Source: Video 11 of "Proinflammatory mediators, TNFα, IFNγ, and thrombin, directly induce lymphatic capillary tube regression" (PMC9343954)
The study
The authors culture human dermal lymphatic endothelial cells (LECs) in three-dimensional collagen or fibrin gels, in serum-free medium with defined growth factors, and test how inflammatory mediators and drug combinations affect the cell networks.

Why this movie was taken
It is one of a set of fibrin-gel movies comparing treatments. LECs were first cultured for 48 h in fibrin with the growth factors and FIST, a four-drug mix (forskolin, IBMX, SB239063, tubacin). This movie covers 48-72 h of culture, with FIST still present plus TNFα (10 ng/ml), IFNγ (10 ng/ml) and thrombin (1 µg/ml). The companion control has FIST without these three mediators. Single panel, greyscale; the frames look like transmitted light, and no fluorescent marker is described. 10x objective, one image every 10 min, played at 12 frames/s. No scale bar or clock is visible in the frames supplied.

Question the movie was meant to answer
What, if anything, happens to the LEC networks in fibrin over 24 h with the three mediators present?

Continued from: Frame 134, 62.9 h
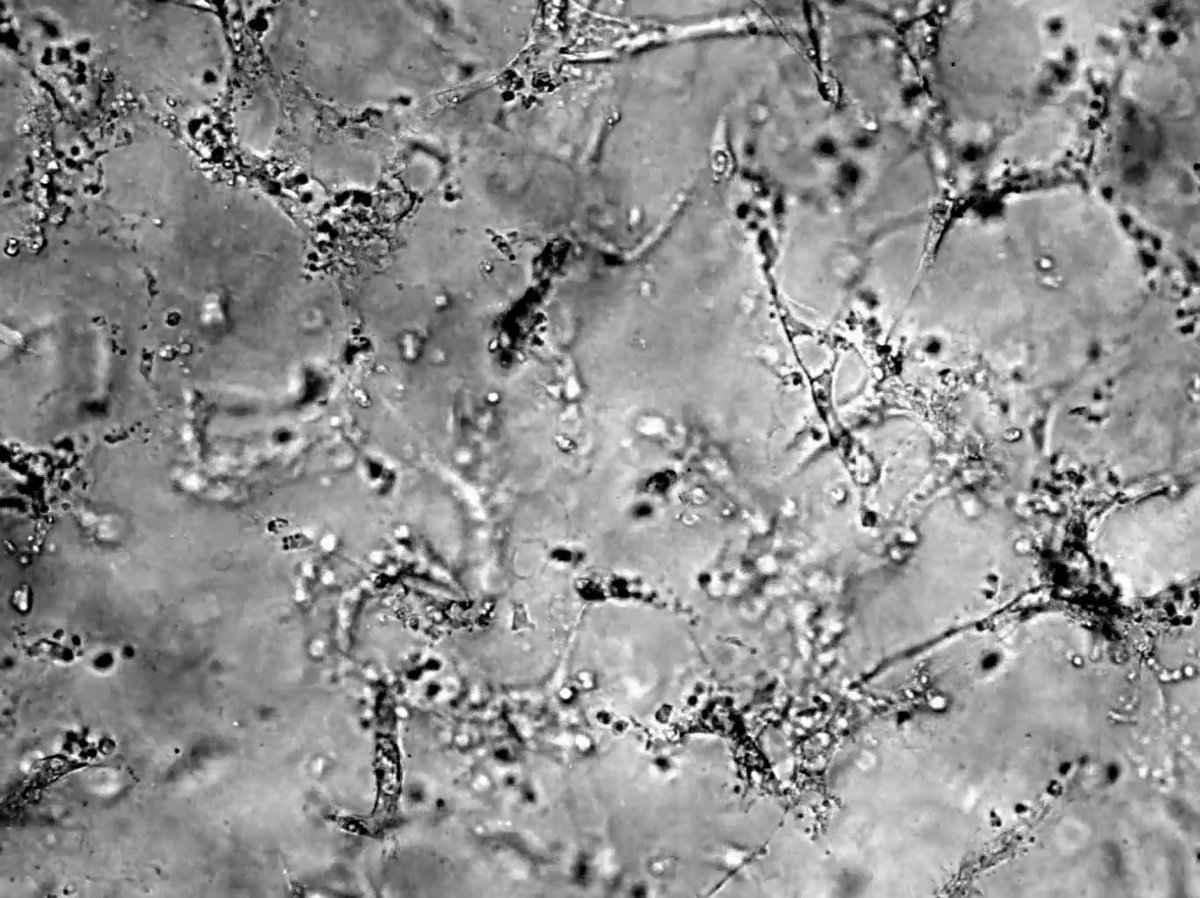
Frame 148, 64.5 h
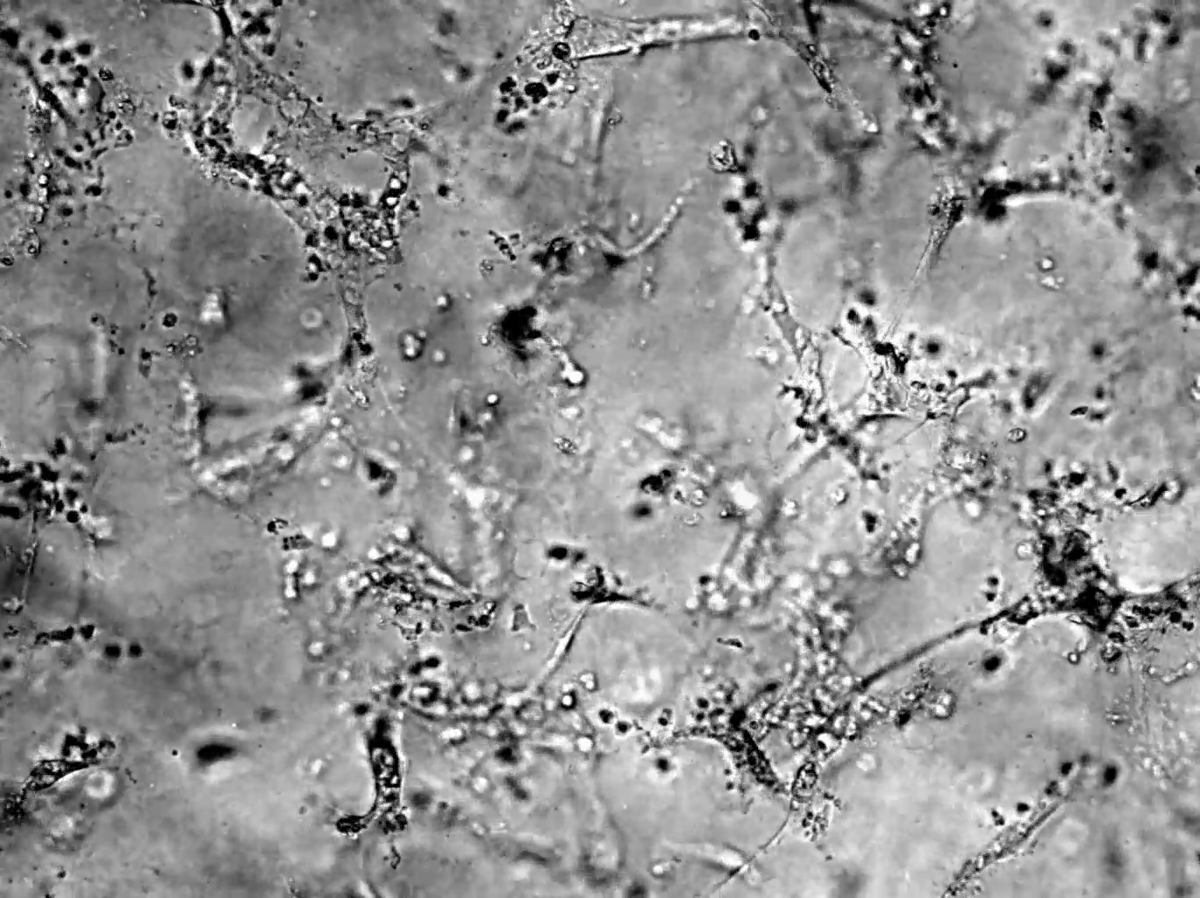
The LECs are retracting, dying and re-linking side by side, so survivors replace some bridges but not the lost framework. The cord below the ring-shaped mesh lets go of its lower end: its tip shortens by 63.5 h, leaves a separate dark body by 63.7 h and draws up to the mesh base. That fits tension exceeding adhesion. The dark upper-central cell parts from its lower portion by about 63.7 h, and the spindle that the neighbouring process was reaching pulls in its tail and rounds up by about 63.2 h, so that link was never made.

Other cells still pull. A crescent-shaped cell between the mesh and the large right junction disappears within about 10 minutes near 63.5 h, as a compact dark body appears just above; this is probably the same cell recoiling from a lost lower hold. A beaded strand then extends from the mesh toward it. The midline cell regains pointed arms as the strand from the cord below thickens into a tapered process, so this site stays occupied by living, gripping cells. The upper-right spindle keeps its fine tether to the mesh.

Raised contractility and TNFα/IFNγ-driven death both remain plausible.

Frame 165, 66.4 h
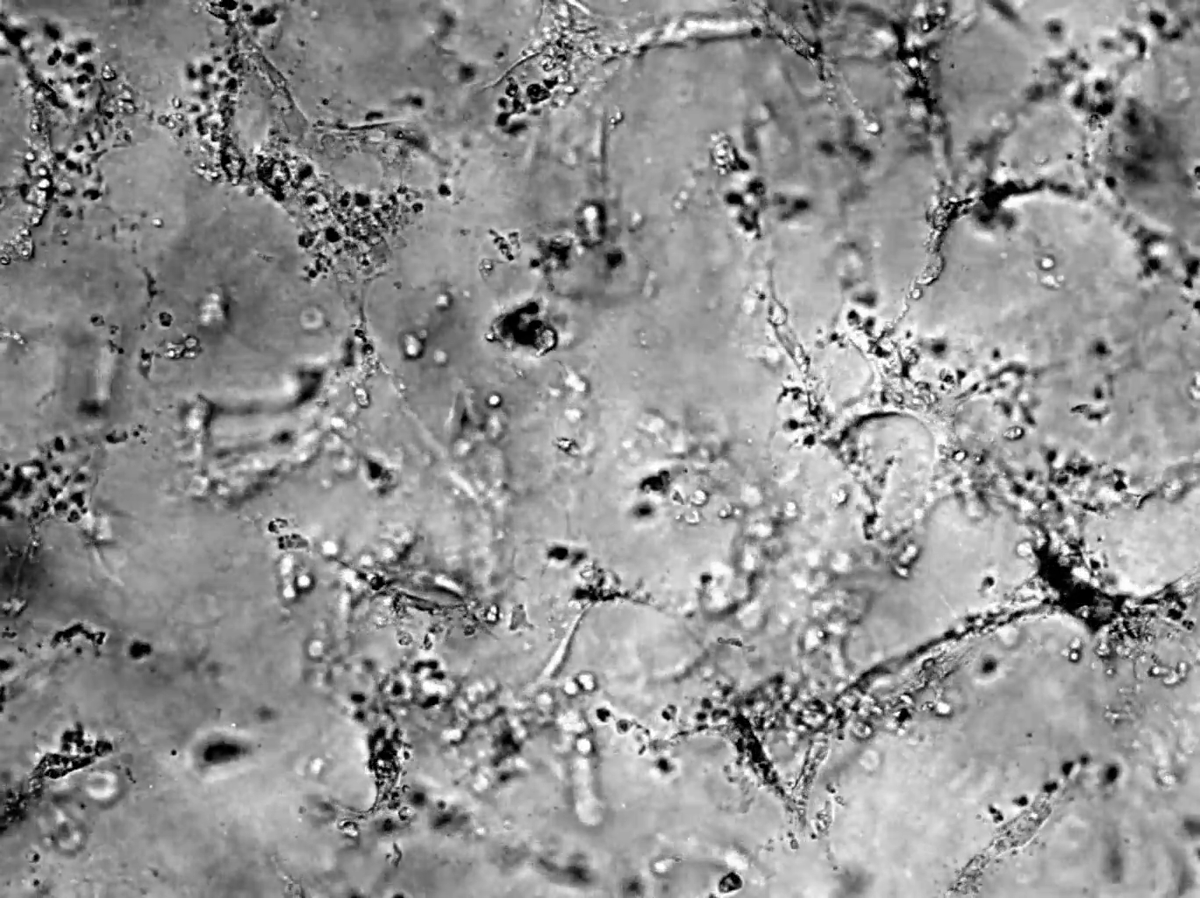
The remaining LECs are drawing into a few thick, tense spans while finer links fragment. The large right junction packs its cells into a smaller, darker mass, and its cord to the lower bead cluster gains a broader, granular strand alongside it, clear by 66.1 h. Survivors may be migrating along this anchored span, or the junction may be reeling its neighbours in. Below the ring-shaped mesh, a taut edge bows into a smooth arch by 66.4 h, as expected of cell edges pulling between fixed points.

Elsewhere, losses dominate. The upper-right spindle keeps its pointed tether until about 65.7 h, shortens by 66.1 h and is a beaded chain by 66.4 h, probably apoptotic. The curved process near the upper-central cell lasts until 66.1 h, then only round bodies remain there. The neck below the upper-left junction thins to a thread by about 65.5 h.

TNFα/IFNγ-driven killing remains plausible; the continued pulling shows that some cells still have working actomyosin, though thrombin's part cannot be isolated.

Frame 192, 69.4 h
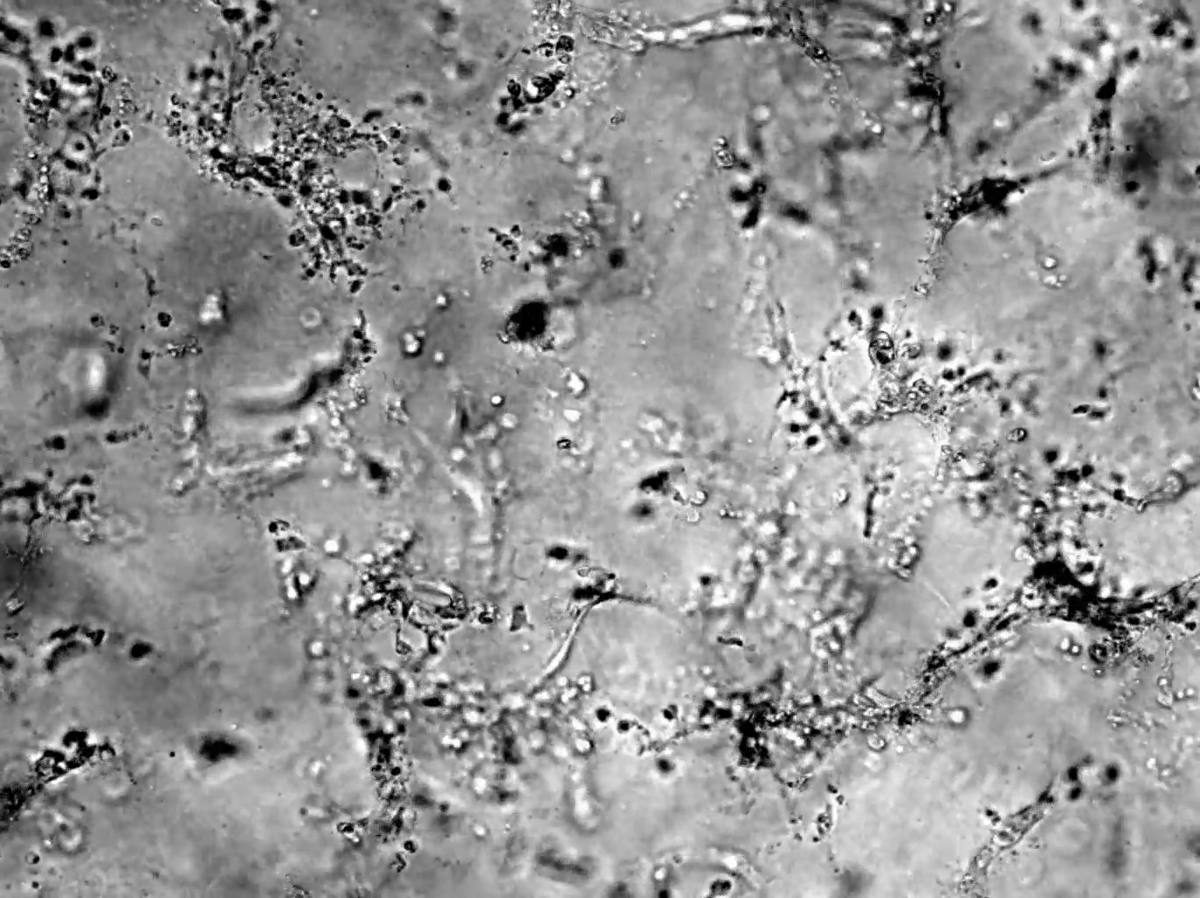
The LECs can still rebuild a major span after it fails, although they are losing the cells needed to do so. The smooth, dark strand from the large right junction toward the lower bead cluster gives way by 66.8 h, and its junction-side end recoils into a compact knob. This release of tension exposes the granular strand alongside. From 67.4 h that strand meets the knob, and by 68.4-69.4 h cells again form a continuous, stretched cord, probably by migration and protrusion along remaining contacts. That makes survivor migration more plausible than reeling-in alone.

Elsewhere anchorage and viability fail. The V-shaped process below the bead cluster is lost by 68.4 h, and the arch below the ring-shaped mesh fades into a granular edge by 69.4 h. The upper-left junction loses its lower thread and becomes a mass of small bodies, consistent with apoptosis. The midline cell remains extended, and the upper-right knot gains a straight link upward, so TNFα/IFNγ-associated death, if that is its cause, remains uneven.

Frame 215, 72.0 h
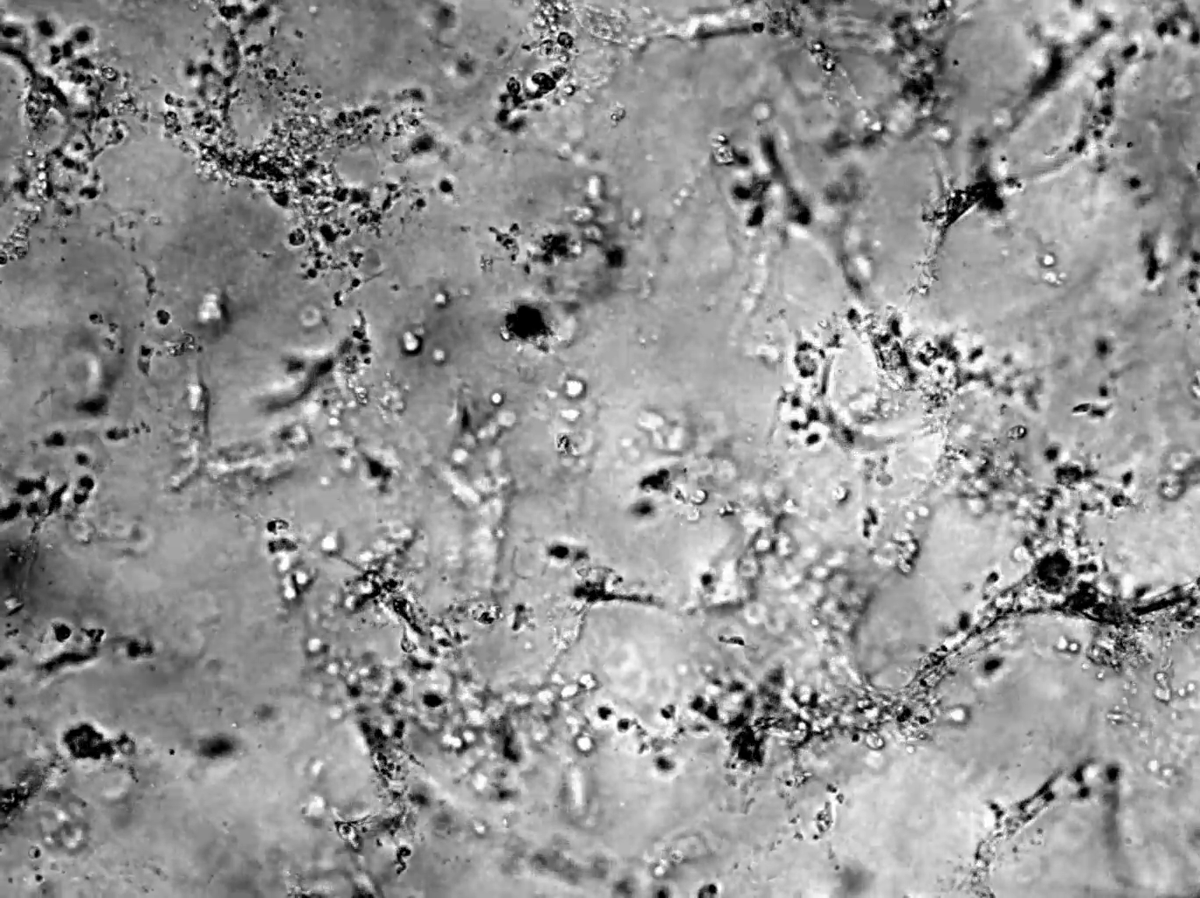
At 72 h the LEC network has become islands of cells and debris joined by a few living spans, yet survivors can still bridge gaps. Cells above the ring-shaped mesh send a process down from about 69.9 h; it nears or meets the mesh by 70.7 h and persists to the end. The rebuilt cord from the large right junction also stays continuous, so cell-cell adhesion and traction survive there.

Elsewhere, losses continue. The midline cell keeps its lower arm until 71.1 h, then only a faint, beaded trace remains. A lower-left cluster compacts into a dark ball by about 71.1 h, and the elongated cells left of the mesh give way to round bodies between 71.6 and 72.0 h. The slender lower-right cell, which had recovered, now looks beaded and is probably dying.

Over 24 h, piecemeal death and retraction outpaced repair despite FIST. TNFα with IFNγ plausibly drives the killing and thrombin may add contraction, but this movie cannot separate them, nor exclude fibrin breakdown.

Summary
Lymphatic endothelial cells (LECs) hold a network in fibrin by adhering to each other and the matrix while actomyosin pulls; a cord lasts only while its cells live and stay anchored. At 48 h, thick cords linked dense junctions around open meshes. The framework held for roughly four hours while single cells remodelled. From about 52.4 h, cells fragmented into round bodies within tens of minutes, resembling apoptosis, and some links parted. By 54.1 h survivors were also extending processes and forming links. From about 57 h whole cord segments became beaded, and between 58 and 63 h many bridges failed, some recoiling as if under tension. From about 63 h the network moved less and less, as fewer active cells remained. Survivors still rebuilt the cord from the large right junction after its strand failed at 66.8 h, and a process reached the ring-shaped mesh by about 70.7 h. By 72 h, islands of cells and debris remained, joined by few spans. Death and retraction outpaced repair.

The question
With all three mediators and FIST present, the network breaks down over 24 h through piecemeal cell death, retraction and lost links, without one synchronous collapse. Compare 48.0 h (continuous cords) with 58.2 h (beaded segments), 62.9 h (separated clusters) and 72.0 h (mostly debris, few spans). An index of elongated structure falls from 0.45 to 0.31, mostly between 55 and 63 h, and compact dark round bodies rise from about 180 to 280. In the FIST-only control, cells extend and retract but the main cords survive: the index goes from 0.48 to 0.46 and the round bodies do not increase. The mediators together are therefore the likely cause, although this is one field per condition. Each mediator's share stays hidden, apoptosis is inferred from shape alone, and focus drift makes some individual losses uncertain.

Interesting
1. Rounding was sometimes reversible: the granular ball at the lower central junction regrew spikes from 58.3 h and joined a neighbour, and the slender lower-right cell lengthened again around 60.8 h. Rho-driven contraction may precede or mimic death. Moderately sure, since neighbours could confuse identity. Test: sparse membrane labelling with a caspase-3/7 reporter, with and without ROCK inhibitor.

2. Debris is not cleared and hardly moves: one round body beside the lower-right cell stays within a fraction of its width from 54.1 to 72.0 h, although its neighbour shifts by about a body width late on. The gel there probably remains solid, arguing against wholesale fibrin dissolution; local lysis remains possible. Fairly sure of the positions. Test: fluorescent fibrin with embedded beads, plus aprotinin.

3. The breakdown looks preventable. In the companion movie with the same mediators plus SB415286, a GSK-3 inhibitor, main cords still stand at 72 h (index 0.45 to 0.46), with beading at some ends. GSK-3 activity may help turn the inflammatory signal into death or lost adhesion. This is a guess from one field. Test: a second GSK-3 inhibitor with live caspase and junction reporters, giving each mediator singly.

